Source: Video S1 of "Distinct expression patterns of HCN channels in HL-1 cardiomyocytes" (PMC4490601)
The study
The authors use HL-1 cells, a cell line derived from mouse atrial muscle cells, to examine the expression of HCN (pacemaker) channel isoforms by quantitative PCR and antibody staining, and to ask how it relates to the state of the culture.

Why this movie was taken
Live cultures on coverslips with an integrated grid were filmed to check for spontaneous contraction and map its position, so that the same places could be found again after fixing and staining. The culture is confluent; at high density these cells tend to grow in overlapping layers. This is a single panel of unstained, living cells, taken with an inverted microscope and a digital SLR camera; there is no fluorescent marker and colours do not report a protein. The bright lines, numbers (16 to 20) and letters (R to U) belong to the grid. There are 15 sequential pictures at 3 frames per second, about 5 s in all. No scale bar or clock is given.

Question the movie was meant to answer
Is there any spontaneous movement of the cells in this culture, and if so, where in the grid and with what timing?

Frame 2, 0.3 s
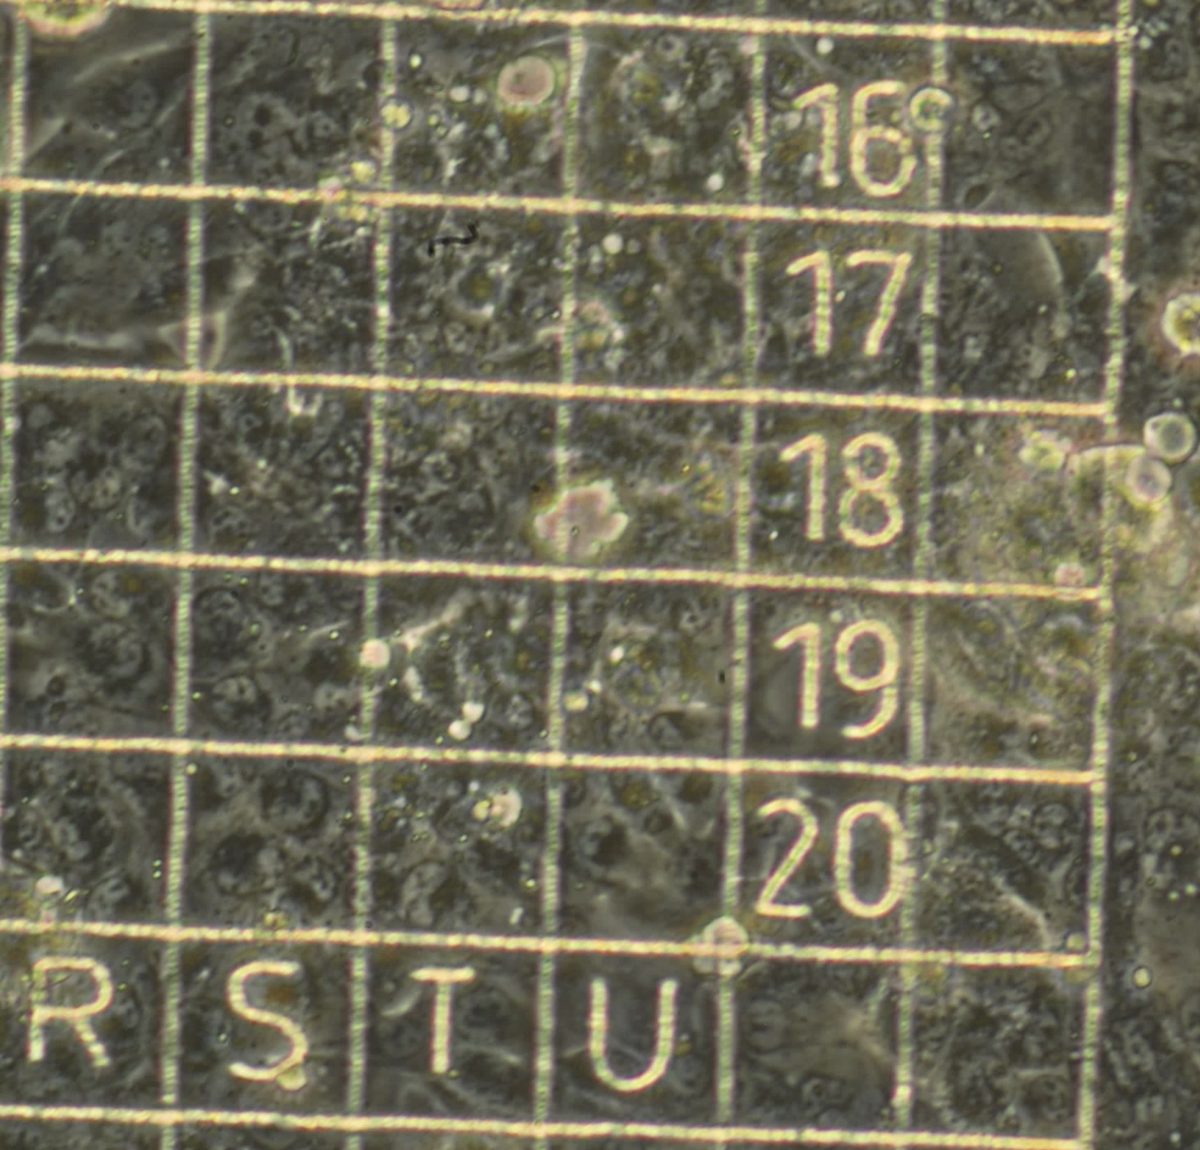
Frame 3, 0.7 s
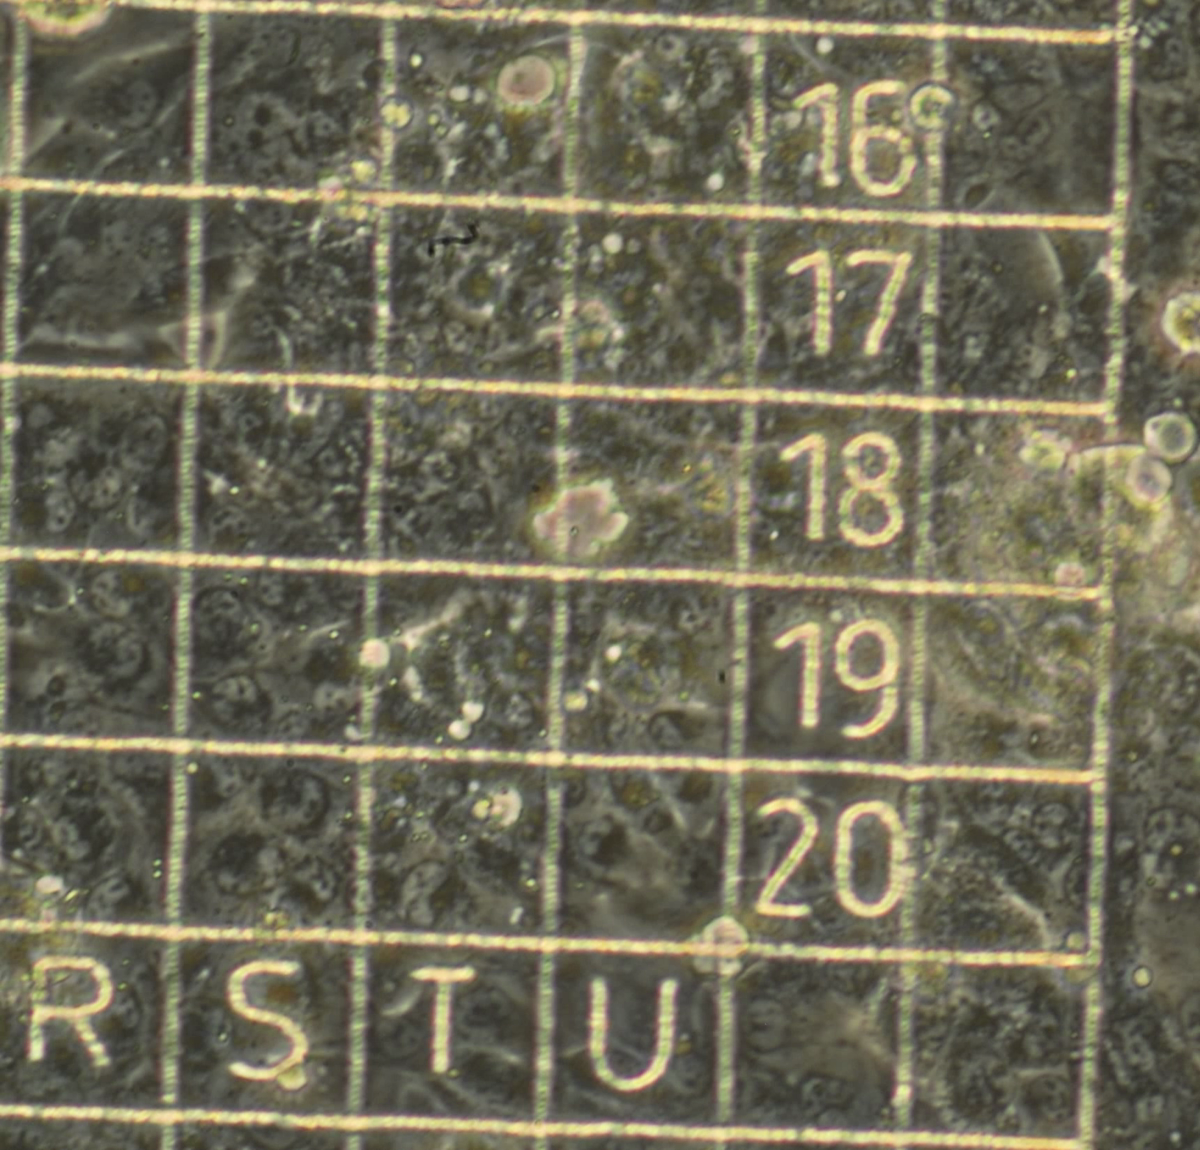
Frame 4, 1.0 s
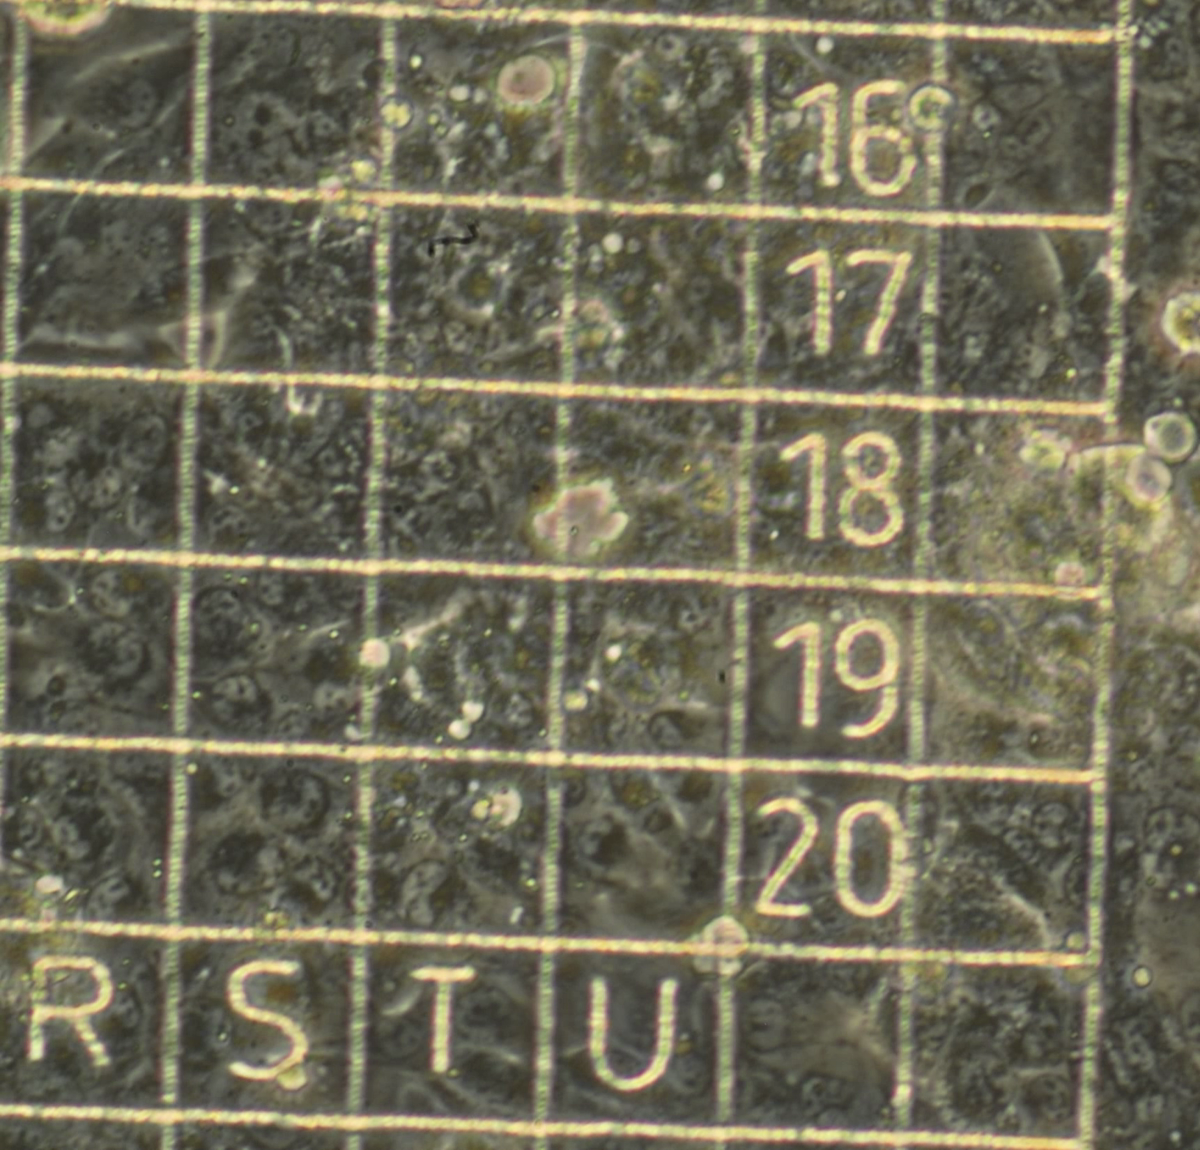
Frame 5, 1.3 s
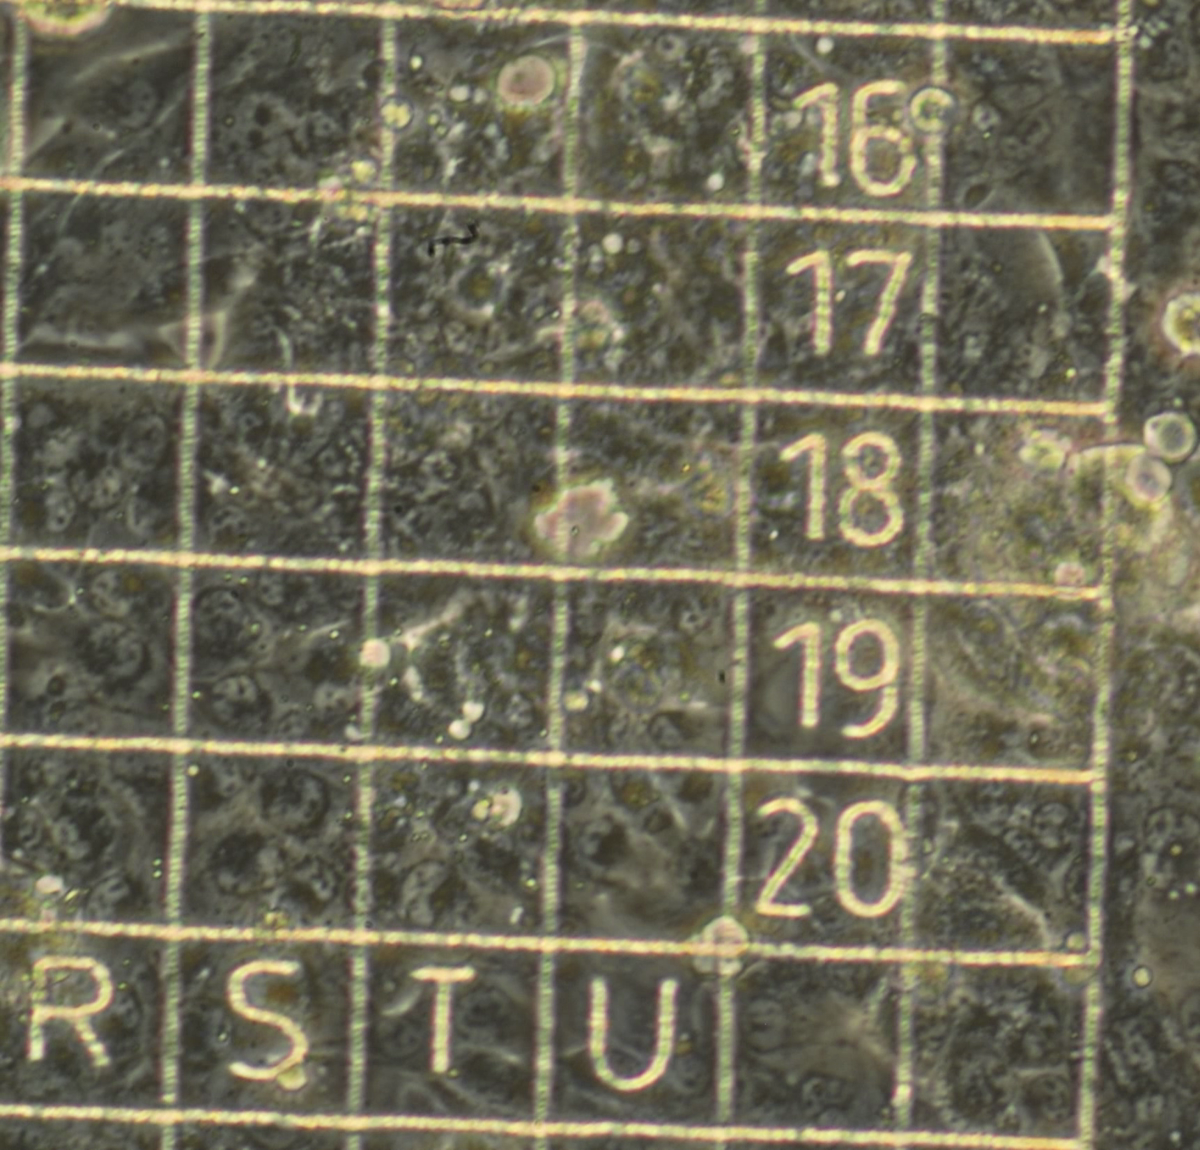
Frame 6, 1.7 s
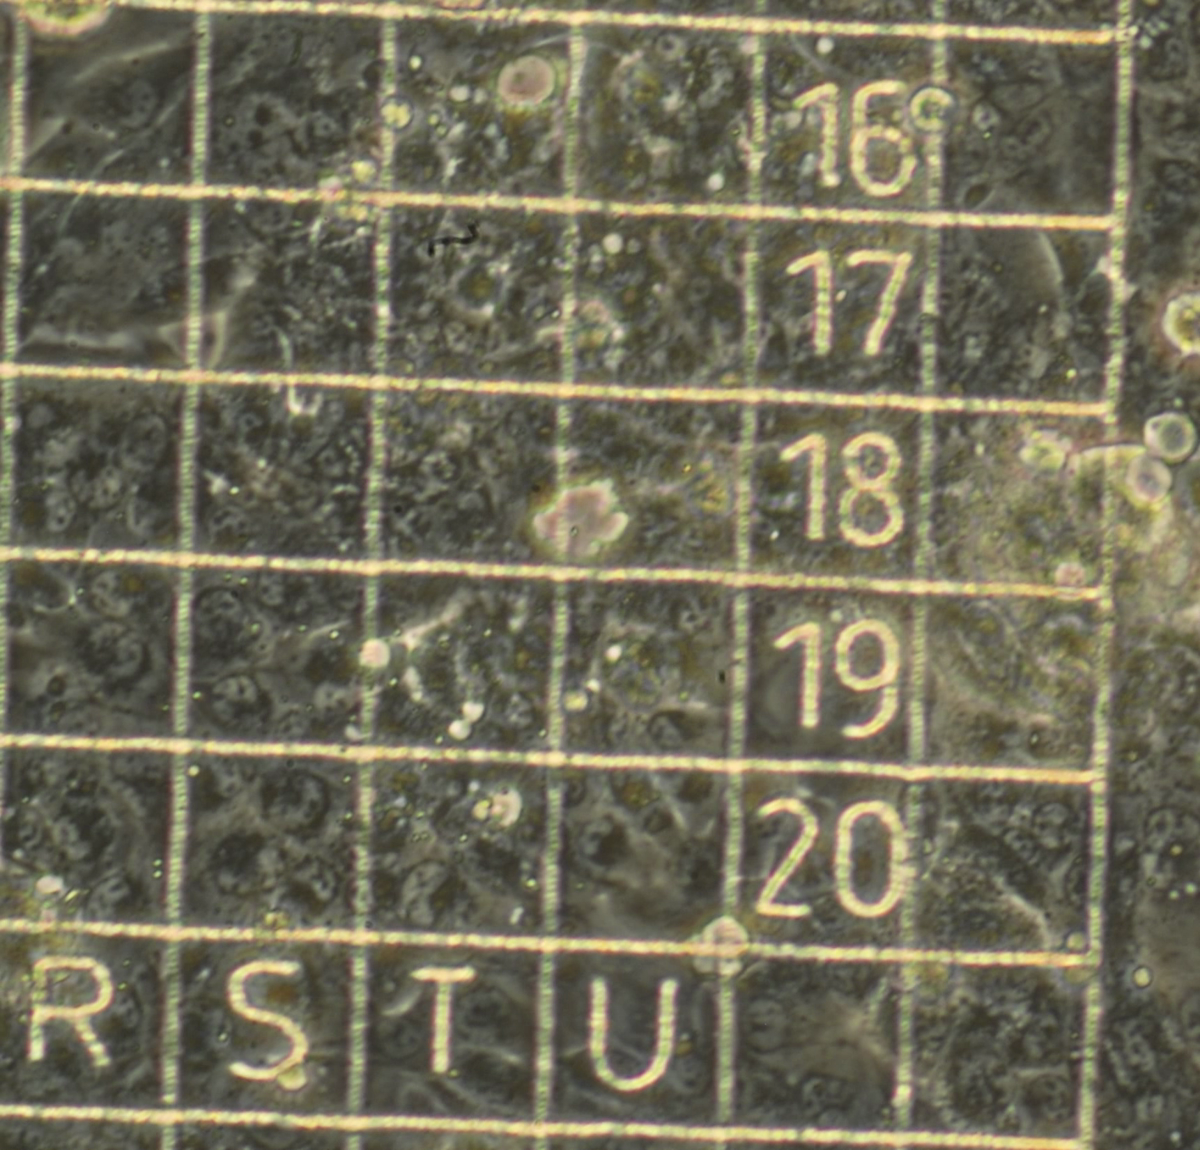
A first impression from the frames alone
The pull grows from beat to beat, by a different factor at each site. Seen in the frames, as measured in the notes: from the first tug to the later ones the U19 pull grows by nearly half and U18 by only a little. The cells beyond the grid grow several-fold. A pure global gain in contraction would tend to scale all sites alike. Inference: if the beat is slightly off three frames, each twitch is caught at a shifting point, and sites on different parts of their twitch would change by different factors. The unequal growth may therefore hold a hidden delay or a difference in twitch shape between sites. A true local increase in calcium release or recruitment of cells remains possible.

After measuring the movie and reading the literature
Edge cells' twitch grows faster than centre's
Over the five beats of one short film of mouse heart-derived cells, the twitch seen at the edge of the picture grew about three- to four-fold while that at the centre grew by a third or less, so one shared change in strength cannot explain it, but at three pictures a second a real strengthening cannot be told from a shift in when each beat was caught.

HL-1 cells are atrial muscle cells that beat in patches. This movie samples one culture three times a second; the patches twitch in frames 2, 5, 8, 11 and 14 and lie still between. Each of the five beats is thus one snapshot somewhere along a twitch. What would decide the cause, fast filming with calcium imaging or a second movie, is not available.

The unequal growth is real. With stage motion subtracted, U19's pull rises 37% and levels off at beat five; U18 changes by about a tenth, within noise. All three windows beyond the grid grow more than three-fold. In a block count, 32 of 36 blocks beyond the grid more than double, against 2 of 183 at the centre. A single gain is rejected (chi2 550, 24 dof), but one gain nearly suffices within each group. The picture is two groups, not a different factor at every site. Equal synthetic twitches passed through six video encodings never produced several-fold growth, though heavy compression distorts weak motion and the real encoder is unknown.

At the edge, tissue beside row 16 moves down and that beside row 17 moves up, as around a local contraction. The strip just inside shows a steady leftward tug and a growing upward one. Inference: the steady part is the central cluster's pull, the growing part the edge's own.

Why it grows is open. If the rhythm is slightly off three frames, each snapshot slides along the twitch. A common twitch with one delay per site fits, the edge lagging U19 by about 0.3 of a rise time. Two independent gains fit equally well. Against the delay, HL-1 conduction at 29-41 mm/s would give 3-5 ms over this distance, assuming 50 um squares, while the model needs roughly 20-65 ms; no growing tail appears in neighbouring frames. Slow coupling, a slower edge twitch or separate pacing would be required. I put sampling phase with unequal timing or shape at 55%, local strengthening at 28%. The first reader's inference is partly supported: global gain is out, the hidden delay is plausible but undemonstrated, and its sign is unresolved.

The paper used the movie only to outline contracting clusters; Fig. S3's picture could not be opened. Beat-varying delays between areas are known in rat cardiomyocytes, and over 70 frames/s is advised for amplitude. The result is mainly a caution: amplitude in this clip is not force. At 70 frames/s or more, constant peaks with a lag would mean timing; a growing edge peak would mean recruitment.

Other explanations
1. True strengthening or recruitment at the edge (about 28%). FOR: rank-2 gain fits; constant-plus-growing vector; 26 of 36 blocks beyond the grid rise at all four steps; the lag demanded by the delay model is long. AGAINST: no independent sign of force or calcium; U19 also grows, then stops.
2. Two separately paced areas sliding in phase (about 12%). FOR: each group is nearly rank 1. AGAINST: both move in the same 5 of 5 frames.
3. Global gain alone (<2%): chi2 550 for 24 dof and rotating edge vectors.
4. Stage shake, focus or compression (about 3%). Grid motion is subtracted; frame 1 is blocky but is not used as a reference in a check. Equal synthetic twitches through 6 encodings never grew several-fold. AGAINST my dismissal: the true encoder and settings are unknown, and heavy compression did distort edge amplitudes (0.34 falling to about 0 in the worst case).
5. Uneven camera intervals: would make phase steps uneven but still needs site-specific timing or shape.

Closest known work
Nearest: PMC8886216 (opened at passages), neonatal rat cardiomyocyte video in which areas of one field contract with beat-varying delay (100 and 160 ms on successive beats). Same: separate areas with changing relative timing. Differs: other cells, fast video, timing resolved. Left as new: only that two areas of one HL-1 culture show unequal growth over five slowly sampled beats.
PMC5805275 MUSCLEMOTION (opened at passages): recommends >70 frames/s for amplitude and time to peak. Same sampling limit; a method paper.
PMC6895104 (opened at passages): 5 frames/s image correlation maps several contraction origins and independent regions; no site-specific growth in the passages read.
PMC3938655 (opened at passages): HL-1 clones, calcium time to peak 59-222 ms, conduction 4-41 mm/s; used as constraint.
PMC8178324 and PMC5968354 (search abstracts only): cluster synchrony; beat-to-beat contraction strength.

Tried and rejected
Whole-image differencing: dominated by stage shake and debris. First flow script crashed; a multi-setting run returned nothing. Dense-flow box beyond row 17: rest SD 0.29 from the rocking round cell, replaced by a narrower window. Twitch tails in rest frames: only 0.02 to 0.07 px before U19 twitches, too small. Falling-flank sampling fits less well (chi2 15 for 18 dof) but is not excluded, so direction of drift and which area leads are open. Shifts injected into decoded frames were recovered exactly but test only the tracker; the encoder was then tested separately. The beat rate is ambiguous: with a beat every 1.5 frames, alternate beats could be missed.

